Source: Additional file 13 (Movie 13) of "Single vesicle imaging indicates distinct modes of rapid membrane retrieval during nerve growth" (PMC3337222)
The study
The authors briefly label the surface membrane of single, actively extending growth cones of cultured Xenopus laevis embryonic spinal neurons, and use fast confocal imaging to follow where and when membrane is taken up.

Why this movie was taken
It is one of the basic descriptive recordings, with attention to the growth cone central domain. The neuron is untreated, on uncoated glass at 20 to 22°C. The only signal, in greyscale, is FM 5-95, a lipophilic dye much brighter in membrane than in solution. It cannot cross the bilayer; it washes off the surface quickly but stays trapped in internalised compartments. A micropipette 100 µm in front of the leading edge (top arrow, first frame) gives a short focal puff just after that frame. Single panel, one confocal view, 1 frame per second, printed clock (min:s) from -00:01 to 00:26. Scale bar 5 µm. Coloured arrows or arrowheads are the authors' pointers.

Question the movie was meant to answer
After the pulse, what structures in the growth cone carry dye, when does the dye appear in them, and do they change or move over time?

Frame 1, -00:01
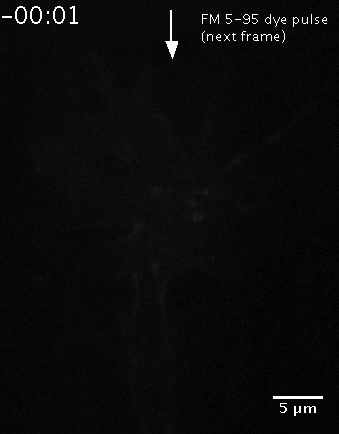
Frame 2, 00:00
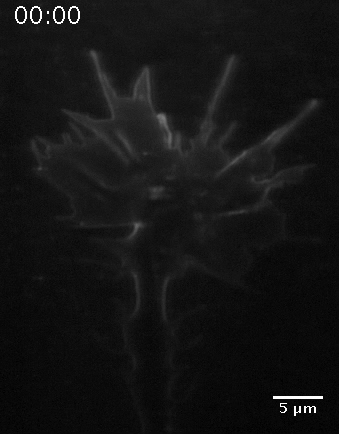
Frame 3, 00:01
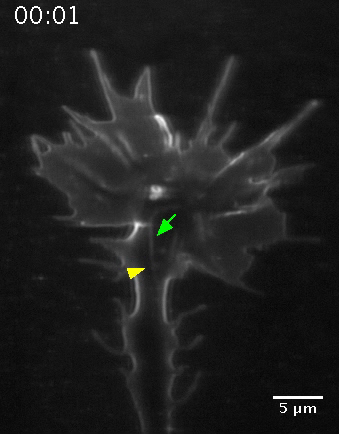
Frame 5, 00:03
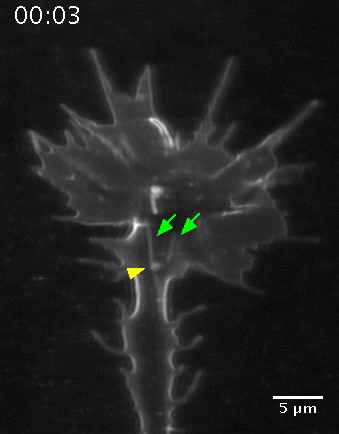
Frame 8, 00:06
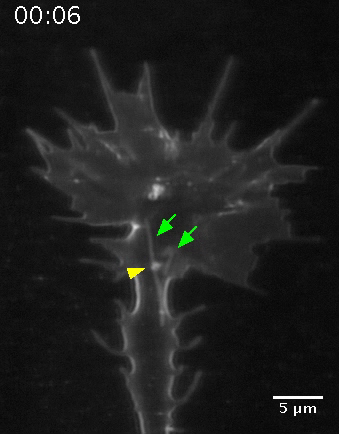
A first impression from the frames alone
Deep central-domain compartments receive dye within about 1 to 3 s of the surface, some where signal existed before the pulse. Seen: the front cluster and first axial line brighten by 00:01, the second line by 00:02 to 00:03 and the swelling by 00:03. The cluster and swelling lie where spots were present at -00:01. Known: the dye does not cross the bilayer. Inference: either very fast bulk uptake delivers dye, or these are existing compartments already connected to the surface through narrow necks. The second would mean that the growth cone keeps a standing tubular surface reservoir reaching from the central domain into the neck.

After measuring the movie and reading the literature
Inner membrane sacs probably already open to outside
In one nerve growth cone, inner sacs and tubes take up dye within about two seconds of a puff, roughly as fast as the nearby surface, which fits the authors' own published conclusion that such sacs are already connected to the surface.

The decisive test, a quencher or acid wash showing whether these compartments are open, cannot be run on this movie, and the paper's double-dye test was reported for vacuoles, not central tubules. What can be checked is timing, in one growth cone.

All four structures named by the first reader brighten where they stand, during or just after a dye puff that lasts about 2 s. The front cluster reaches half-brightness at 0.47 s, beside 0.57 s for the neck surface. The first axial line does so between 0.6 and 1.4 s, the neck swelling at about 1.7 s. Drift and saturation do not explain this.

Several measurements limit the reading. Membrane next to the tubule fills on nearly the same front-to-back schedule, and plain shaft interior is as late as the swelling (1.60 s). The swelling trails its nearest flank by only 0.2 to 0.3 s. Shaft interior also keeps half its peak, so late brightness in the tubule and swelling is only partly their own. Slow labelling of membrane against the glass, which the authors mention, could explain much of it. Depth and narrow necks are therefore untested.

Signal before the pulse is real but says little: neck edges and the notch are lit too, and the cluster's share of its peak equals that of plain surface. It is absent from 4 of 4 clean recordings in Movies 1 and 8. Residual or leaked dye is the simplest cause.

In Movie 8, two of three vacuole regions load before the margins and one slightly after, with saturation making vacuoles look early. The strongest evidence is the authors': 12 of 12 vacuoles took up a second dye pulse, while small vesicles rarely did. I therefore give about 0.8 that the cluster was already open to the surface, 0.6 for the axial tubule and 0.5 for the swelling. A standing membrane reservoir is plausible at about 0.4, but its function and lifetime beyond 27 s are untested.

None of this is new. The source paper shows this very cell in Fig 10A, describes tubules labelling with the surface and reaching up to 12 um into the shaft, calls the vacuoles pre-existing and continuous, and draws both on stalks in Fig 12D. Only half-times and the caution about the first frame are added.

I withdraw an earlier idea, that dye ran back from a closing port at the marginal notch: neighbouring membrane shows the same gradient, and the tubule's own contrast does not. Loss of contact in projection remains, in one tubule.

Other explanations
(a) Ventral or edge membrane against the glass rather than deep compartments. FOR: flank membrane fills on the same front-to-back schedule (0.34 to 1.42 s); shaft interior is equally late and retains 0.50; the paper says ventral labelling lags dorsal by TIRF, not shown. AGAINST: discrete line and swelling stand above flanks throughout; the second line moves. About 0.25 for the axial structures. These would still be surface-connected, but not deep.
(b) Very fast bulk uptake during the ~2 s puff. FOR: tubule and swelling retain more than the neck edge; paper classes tubules as endocytic and Fig 9B shows dextran in a peripheral one at 0:15. AGAINST: in-place filling; 12/12 vacuole relabelling. About 0.15 for tubules, 0.05 for vacuoles. Closure after loading is compatible with both views.
(c) The swelling fills by fusion with labelled tubules. FOR: it fills after both adjoining segments. Not separated from (a). About 0.2.
(d) Drift, saturation or display artefact: below 0.05. A puff-induced focus shift was not testable.
(e) Frame-1 spots are residual or leaked dye over the whole cell: about 0.7; surface edges are lit too. Autofluorescence or previously trapped dye could add to individual spots and was not testable.

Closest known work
Nearest: PMC3337222 (opened, source): same cell and same conclusion, plus the double-pulse test. Left as new: only half-times and the caution about frame 1. Others opened: PMC4698757, surface-connected megakaryocyte membranes and muscle T tubules stained by impermeant FM 1-43 and described as a membrane reserve, different cells; PMC9781077, fungal plasma-membrane invaginations mistaken for endosomes with an FM4-64 analogue; PMC3358275 (part), FM1-43 tubulation at a drug-treated amphibian nerve terminal. PMC2743285: abstract only, surface-connected conduits in infected macrophages. Dailey and Bridgman's vacuoles with a surface orifice: known only through the source Discussion, not opened.

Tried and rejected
Withdrawn after checking: dye running backwards along the tubule from the notch, because flanking membrane shows the same gradient; the 1.2 s swelling lag and higher retention as strong signs of a narrow neck, because shaft interior is equally late and retains 0.50. Contrast half-time at y 230 (3.38 s, sd 0.55) is unreliable next to the bright notch. The interior 'dark centre' half-time of 0.00 s is meaningless because its signal is so low. Automatic tracing jumped to the right neck edge and was replaced. One script failed. A frame-1 correlation contaminated by text was redone. Movie 14 automatic spots found the drawn box, so unused. Movie 11's saturated display gave no independent relabelling test. Literature searches found no closer open paper.

